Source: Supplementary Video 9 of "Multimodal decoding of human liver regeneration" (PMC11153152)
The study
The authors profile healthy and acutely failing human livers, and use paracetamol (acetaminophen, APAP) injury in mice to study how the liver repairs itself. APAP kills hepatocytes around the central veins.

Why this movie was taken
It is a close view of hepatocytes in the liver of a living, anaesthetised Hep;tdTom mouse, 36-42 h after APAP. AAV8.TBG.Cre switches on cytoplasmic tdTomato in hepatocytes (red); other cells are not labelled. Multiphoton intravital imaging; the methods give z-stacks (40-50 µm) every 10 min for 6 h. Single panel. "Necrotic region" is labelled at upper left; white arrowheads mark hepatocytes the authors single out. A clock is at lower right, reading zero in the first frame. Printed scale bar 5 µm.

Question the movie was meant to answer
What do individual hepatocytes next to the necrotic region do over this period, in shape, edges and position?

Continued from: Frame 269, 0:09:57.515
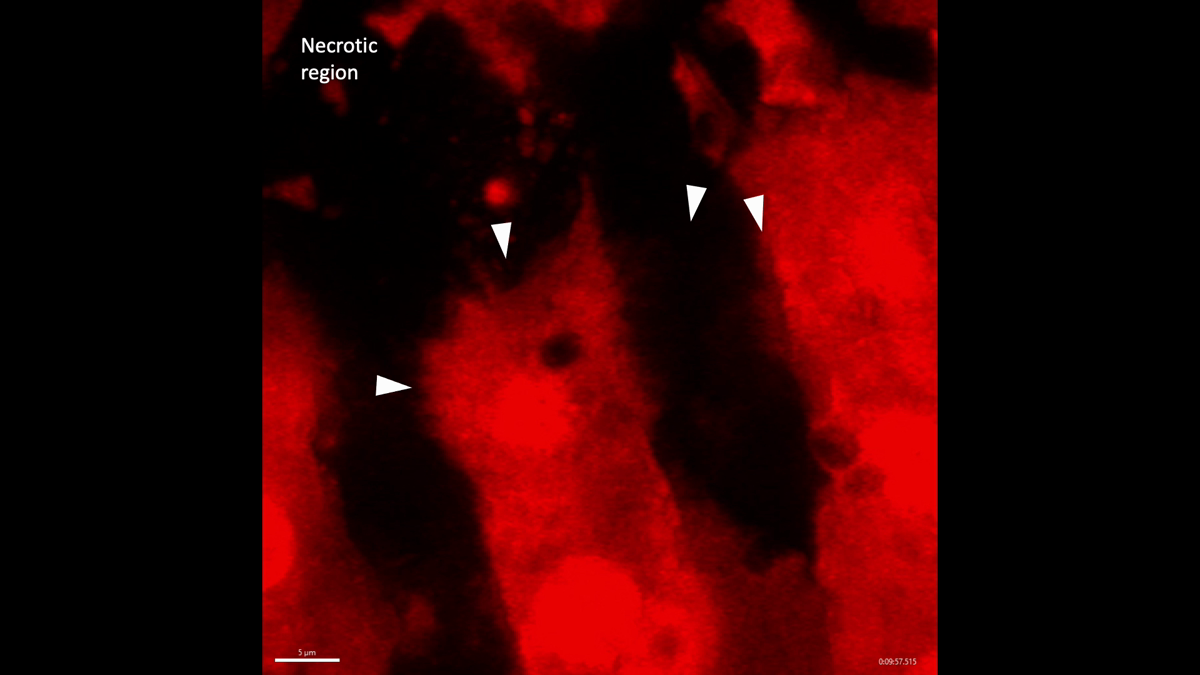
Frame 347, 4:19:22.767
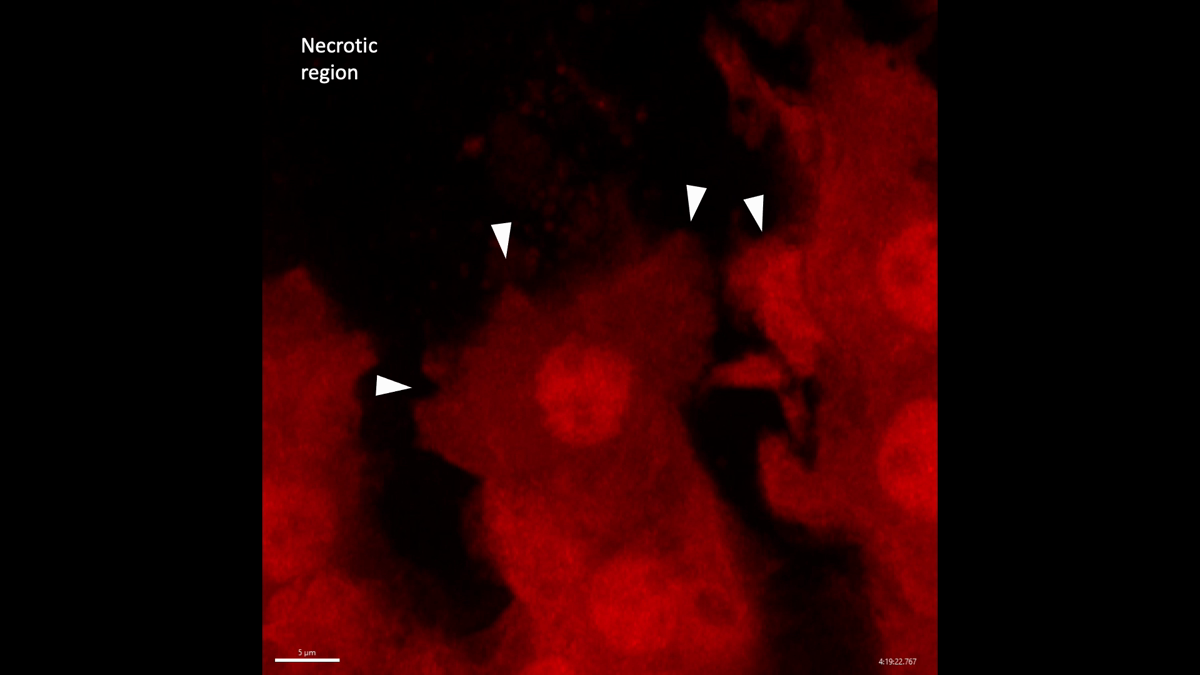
The border hepatocytes repeat the known change of shape, since the clock has only jumped forward through the same recording. The replay says more about the dead tissue beside them. The round remnant seen at 0:10 is gone by 0:50. By 1:20 oval bodies and a small round one are present elsewhere in the dead area, and by about 2:10 they too are gone; whether the round one is the same remnant displaced cannot be told. A scatter of fine specks instead keeps its pattern from 0:50 to 4:19, drifting with the living cells and dimming along with them. Small debris therefore seems held in place, perhaps in the remains of dead hepatocytes, while larger pieces move or cross the plane, possibly carried by unlabelled phagocytes or fluid. This weakens my suggestion that start-to-end loss shows clearance.

A smooth, rounded bay above the right-hand lobe persists for hours but is not always empty, because graded, dim tdTomato lies inside its curved edge at 0:50, 1:40, 3:40 and 4:19. A hepatocyte surface probably slopes out of the plane there, so the bay need not be an obstacle to spreading.

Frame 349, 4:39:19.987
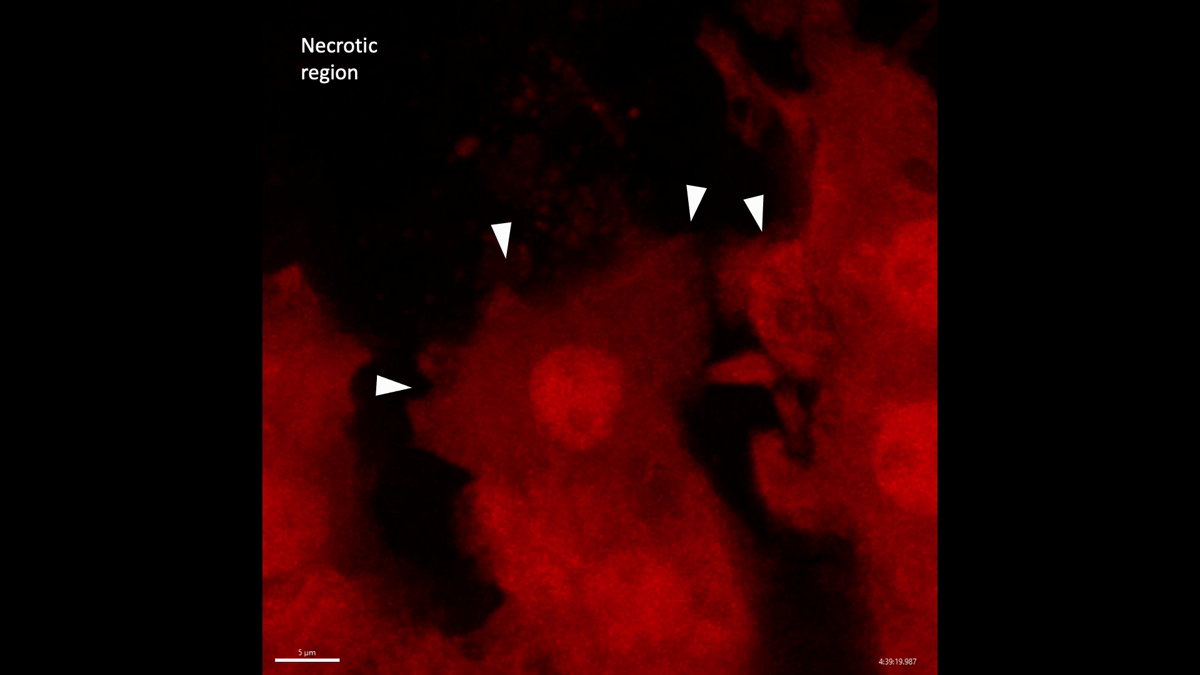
The border hepatocytes keep their spread shape. The clock has already shown these twenty minutes, so this is not further evidence of a plateau. The thin process spanning the right-hand gap adds a little: it stays about 5 µm long and its two ends shift with the neighbouring nuclei and the debris specks by roughly half a micrometre. It therefore rides with the tissue rather than probing and retracting, and is probably tethered.

The front cell's nucleus stays crisp with its probable nucleolus, while the rear nucleus loses its outline and a nearby vacuole fades. A slight tilt, or a plane grazing the top or bottom of the rear nucleus, explains this better than a change in both cells.

The brighter ring in the right-hand lobe is about 6 µm across, close to the front nucleus's 7 µm, which slightly favours a grazed nucleus over a vacuole. That nucleus could belong to an overlapping hepatocyte or a multinucleate one.

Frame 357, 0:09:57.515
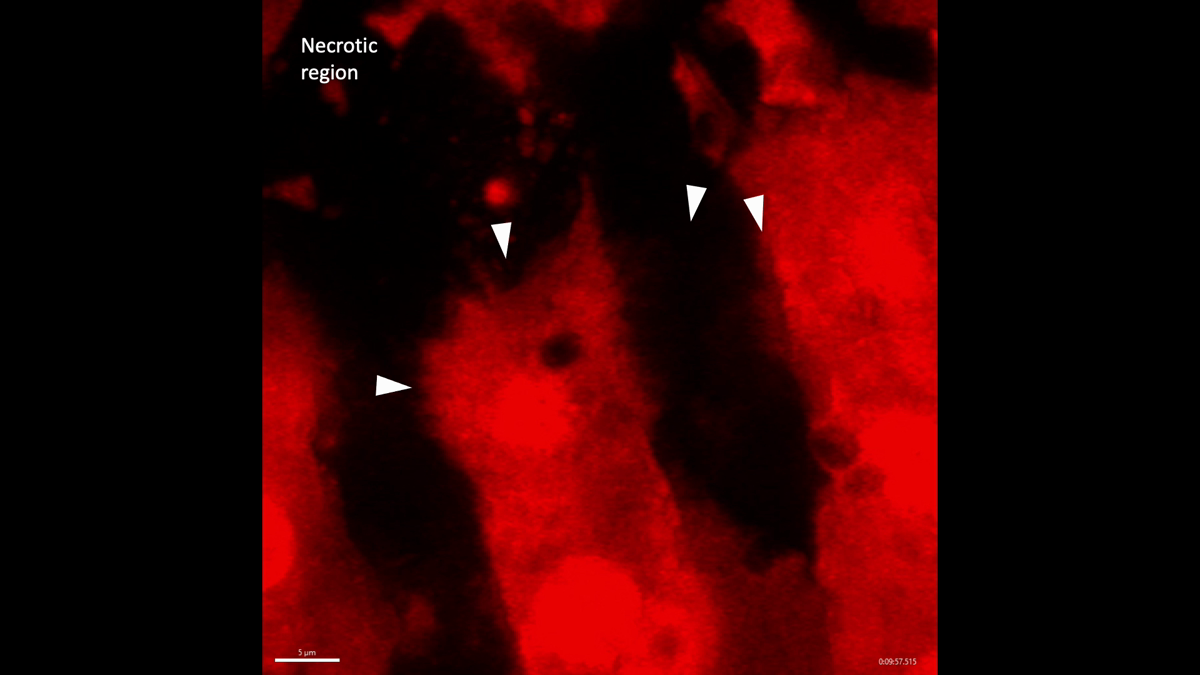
The border hepatocytes have not shrunk back; the clock has wrapped to the start, so this is the same recording replayed.

Measuring from the front cell's own nucleus cancels the shared tissue drift and shows which side of the cell spread. The margin facing the far-left neighbour lies about 7 µm from the nucleus at 0:00 and 8 µm at 0:10, but about 13 µm at 4:39, where its edge is jagged. The opposite flank changes little, roughly 10, 9 and 9 to 10 µm, so little of the right-hand gap's narrowing comes from it. Extension is therefore best supported toward the far-left neighbour, probably by actin-driven protrusion into space left unfilled there, although the cell's sloping side could add to it.

The front nucleus's outline also shrinks between 0:00 and 0:10 as a neighbouring vacuole vanishes, so the 1 to 2 µm changes are within the depth uncertainty. The 5 µm one is larger than that, but start and end show different depths of the tissue, so not all of it need be growth.

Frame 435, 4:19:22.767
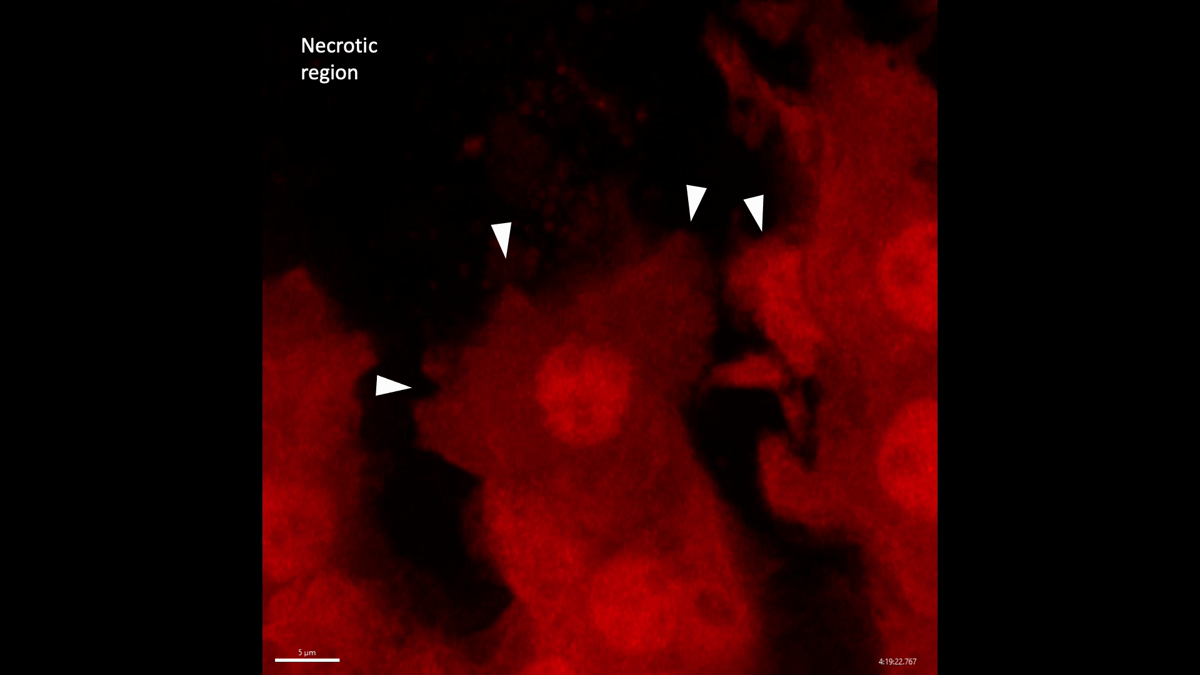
The border hepatocytes repeat their known change of shape, because the clock has only jumped forward through the same recording, but the replay dates the front cell's left flank. Measured from its own nucleus, that margin is about 9 µm away from 0:40 to 1:00, about 11.5 µm at 1:20, 12.5 µm at 1:40 and 13 µm by 2:20, and then stays there to 4:19. The broad front, by contrast, is in place by 0:40.

More than half of the flank's gain falls between 1:00 and 1:20, when cells and debris all shift by about 2 µm and vacuoles change, so a depth change may account for much of it. A dim, sharply edged shelf about 2 µm wide already lies along the flank from 0:40 to 1:00. It could be a thin lamella that cytoplasm later filled, or the cell's sloping side. The last 1.5 µm is better evidence for protrusion, because it is gained slowly in a steady view as the flank's point blunts into a broad face. Actin-driven spreading could easily work at about 1.5 µm per hour, and the later plateau suggests that a new adhesion or a physical limit stopped it.

The far-left neighbour's edge stays about 15 to 16 µm from the front cell's nucleus, so the gap narrows because the front cell's margin moves.

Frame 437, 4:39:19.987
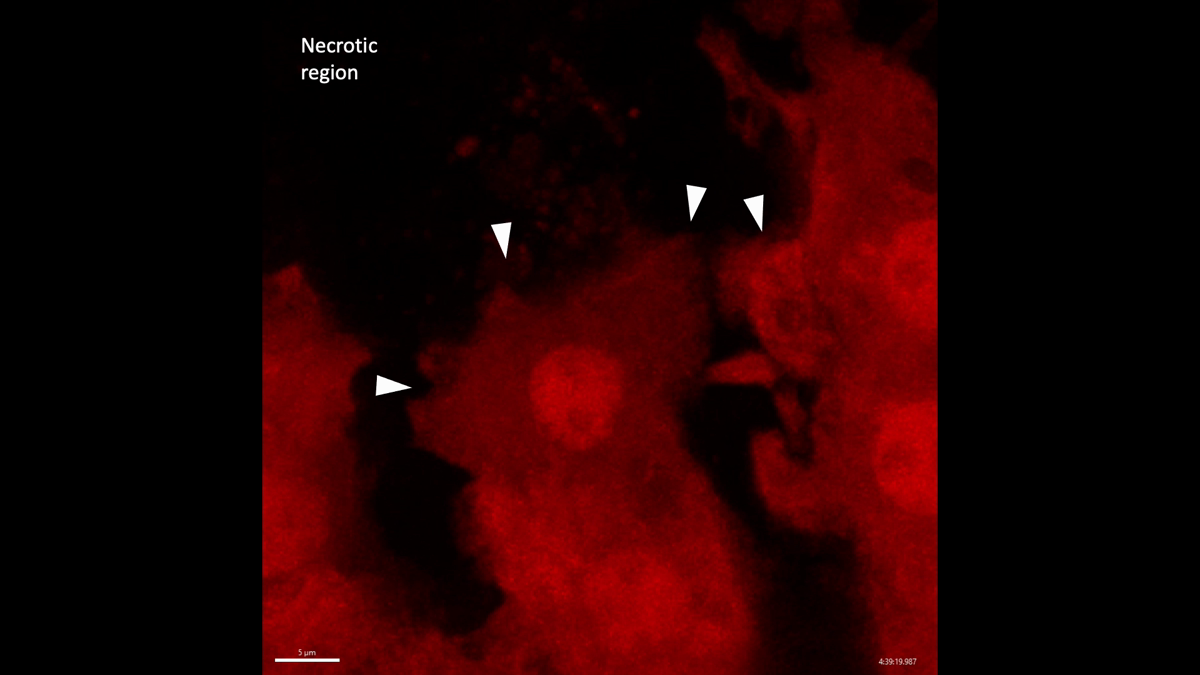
The border hepatocytes keep the shape they have already reached. The clock repeats a known twenty minutes, so this is no new evidence for the plateau. The front cell's jagged left flank stays about 13 µm from its nucleus. Flank, nucleus, far-left neighbour and the process in the right-hand gap all shift by about half a micrometre, so that extension is held while the tissue drifts.

The broad front's margin grades more softly into the necrotic region. The cell may slope or thin there, so the exact position of this edge is less reliable than that of the crisper flank. The upper right-hand nucleus also loses some of its ringed outline, as the left group's rear nucleus does. Blurring in separate cells supports a small depth change across the tissue, probably uneven because the front nucleus stays crisp, and the lobe's new ring probably reflects that more than remodelling of the lobe.

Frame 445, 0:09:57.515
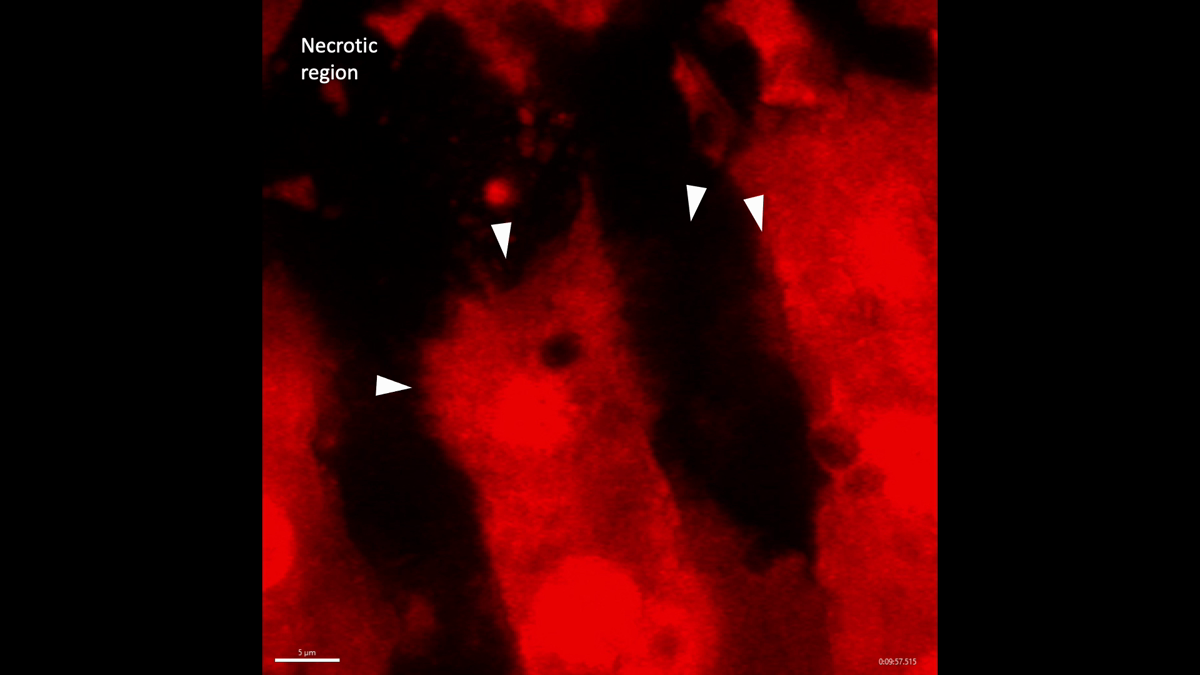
The border hepatocytes have not retracted; the clock has wrapped to the start, so the recording is replaying.

Measured from the upper right-hand nucleus, the brighter edge of that tissue lies about 9 µm away at 0:00 and still 9 to 10 µm at 0:10, so the thick cytoplasm only drifts with its nucleus. What disappears is a dim sheet beyond a sharp step, which had reached roughly 13 to 16 µm. It could be a thin lamella withdrawn by actin and myosin. An overlapping hepatocyte leaving the plane is at least as likely, since vacuoles nearby change in the same ten minutes.

At 4:39 the right-hand lobe's edge lies about 15 µm from what appears to be the same nucleus, little farther than the sheet at 0:00. Net spreading of the lobe is therefore unproven, allowing a micrometre or two of error. The better evidence for real extension is the slow filling-out of the left cell's flank after 1:20.

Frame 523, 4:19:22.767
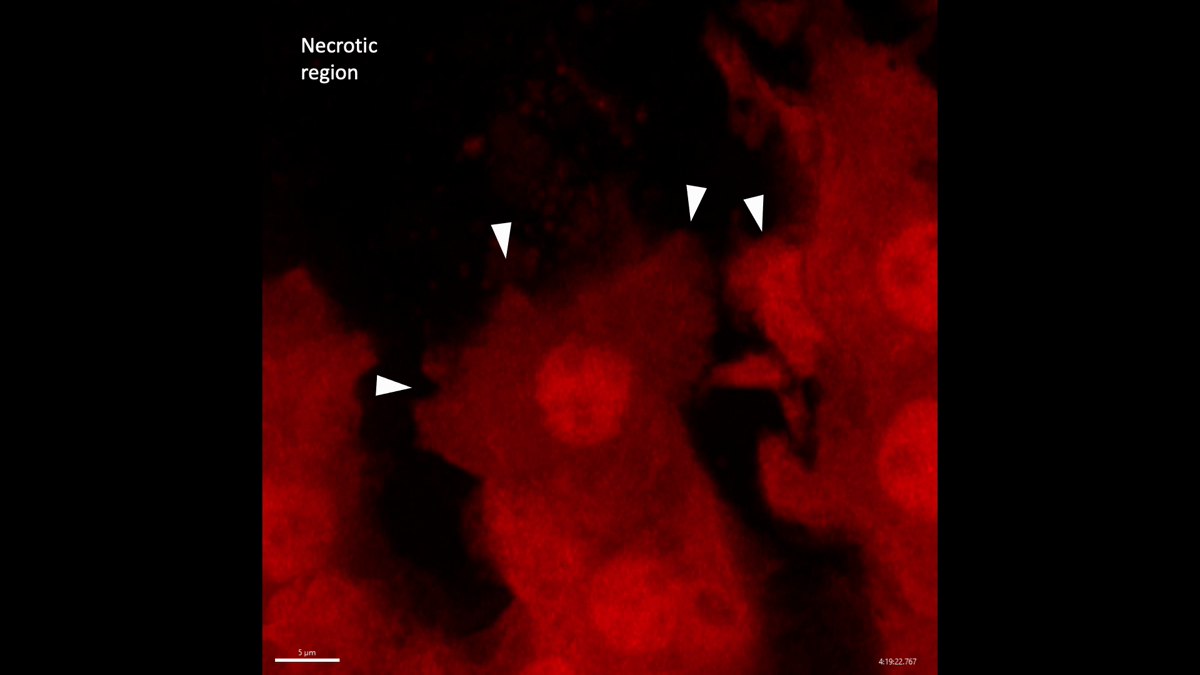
The border hepatocytes repeat their known change of shape, because the clock has only jumped forward through the same recording. The replay does show how the thin process arose. At 0:50 and 1:00 the right-hand lobe ends in a short tail that points away from the necrotic region. By 1:20 the tail is a bright knob, still continuous with the lobe, with a corner turned toward the left cell. That corner then draws out step by step into a wedge. Measured from the left cell's nucleus, which cancels shared drift, its tip comes about 1 µm closer by 1:40 and about 3 µm closer by 2:20. It ends within 1 to 2 µm of the left cell's flank, and mostly stays there to 4:19. Its base moves much less, so the process lengthens from about 2 to 5 µm.

This growth is gradual over several time points while the view is steady, so it is among the best evidence here for real protrusion, and its early continuity makes the right-hand hepatocyte the likely owner. Actin-driven extension that stops and adheres on near contact would fit, although a sloping edge entering the plane remains possible. By 2:50 a dim line separates its base from the lobe, and a dim strand runs down from the base.

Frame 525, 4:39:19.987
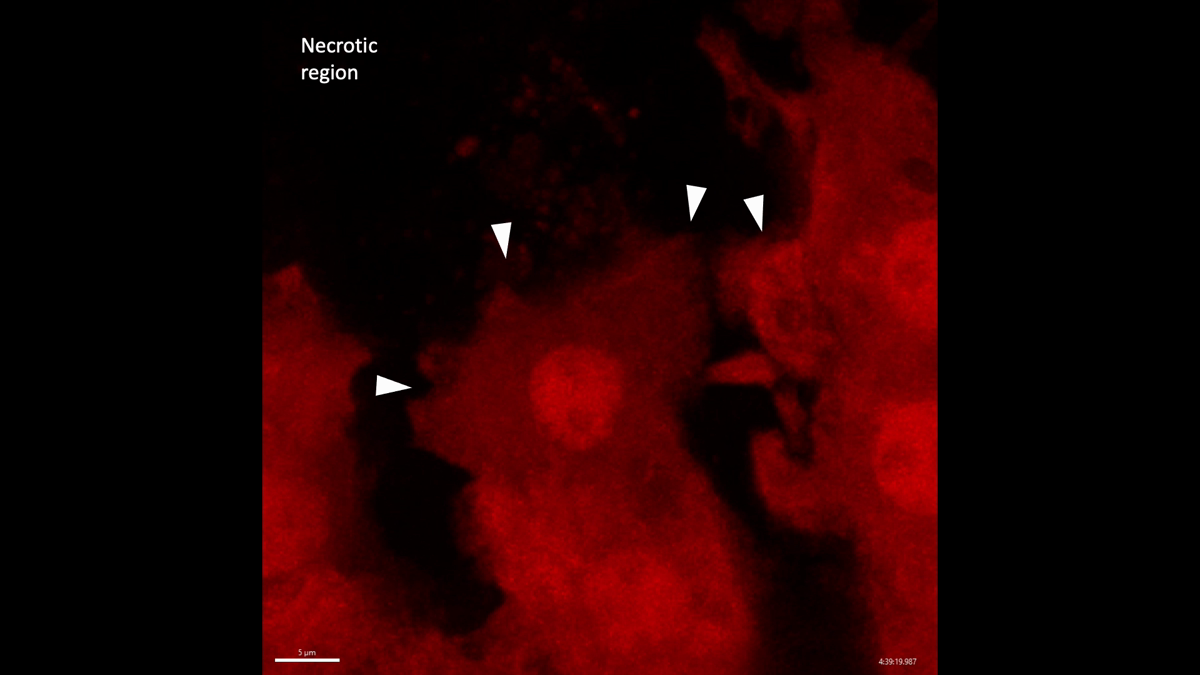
The border hepatocytes hold their spread shape. The clock repeats twenty minutes already seen, so this adds no evidence for a longer plateau.

The comparison does help interpret the thin process. Its brightness and wedge shape hardly change, and its tip stays beside the left cell's flank, while the adjacent lobe changes texture and the rear nucleus loses its outline. If a small depth change explains those neighbours, the process probably extends through some depth, more like a sheet or ridge cut in section than a fine filament. That modestly favours real growth for its earlier 3 µm advance, although the depth change may simply be smaller there.

The dim strand below its base does not explain how the process is attached: at both times dark clefts flank the strand and separate its lower end from the right-hand cytoplasm. Its earlier continuity with the right-hand lobe remains the best clue to its owner.

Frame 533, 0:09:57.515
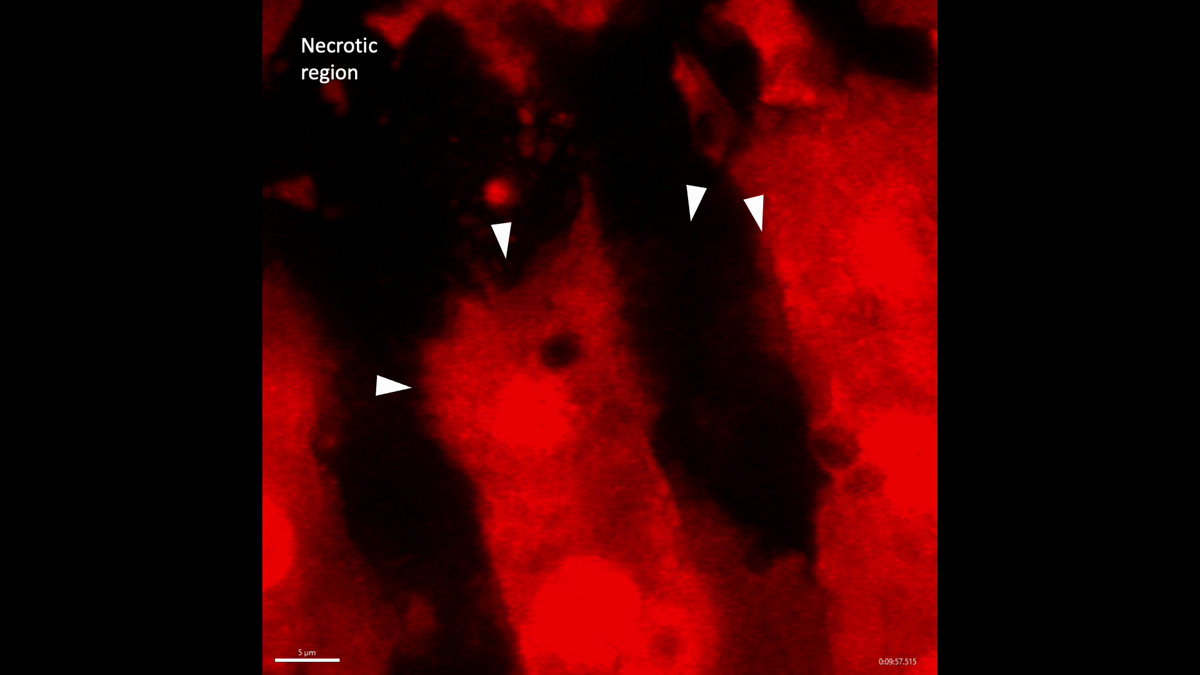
The border hepatocytes have not retracted or regained tdTomato; the clock has wrapped to the start, so this is a replay.

Comparing the two ends tests whether the front cell leaks or thins. At 4:39 its cytoplasm facing the dead tissue is about 0.6 times as bright as the cytoplasm well behind its nucleus, while its nucleus is still sharply bright. Soluble tdTomato lost through a damaged membrane would probably drain from both compartments, although this large protein leaves nuclei slowly. At 0:10, however, the same comparison already gives about 0.7. The front was therefore dimmer from the start, as expected of a thin or sloping edge beside a thick nucleus. The small extra difference at 4:39 comes with a rear nucleus that has lost its outline, so a different section through the rear cell explains it better than flattening of the front one.

One caution: the nuclei are so bright at 0:00 and 0:10 that the display saturates, hiding any nucleoli. Their later visibility is therefore no evidence of nuclear change, and early nucleus-to-cytoplasm contrast cannot be measured.

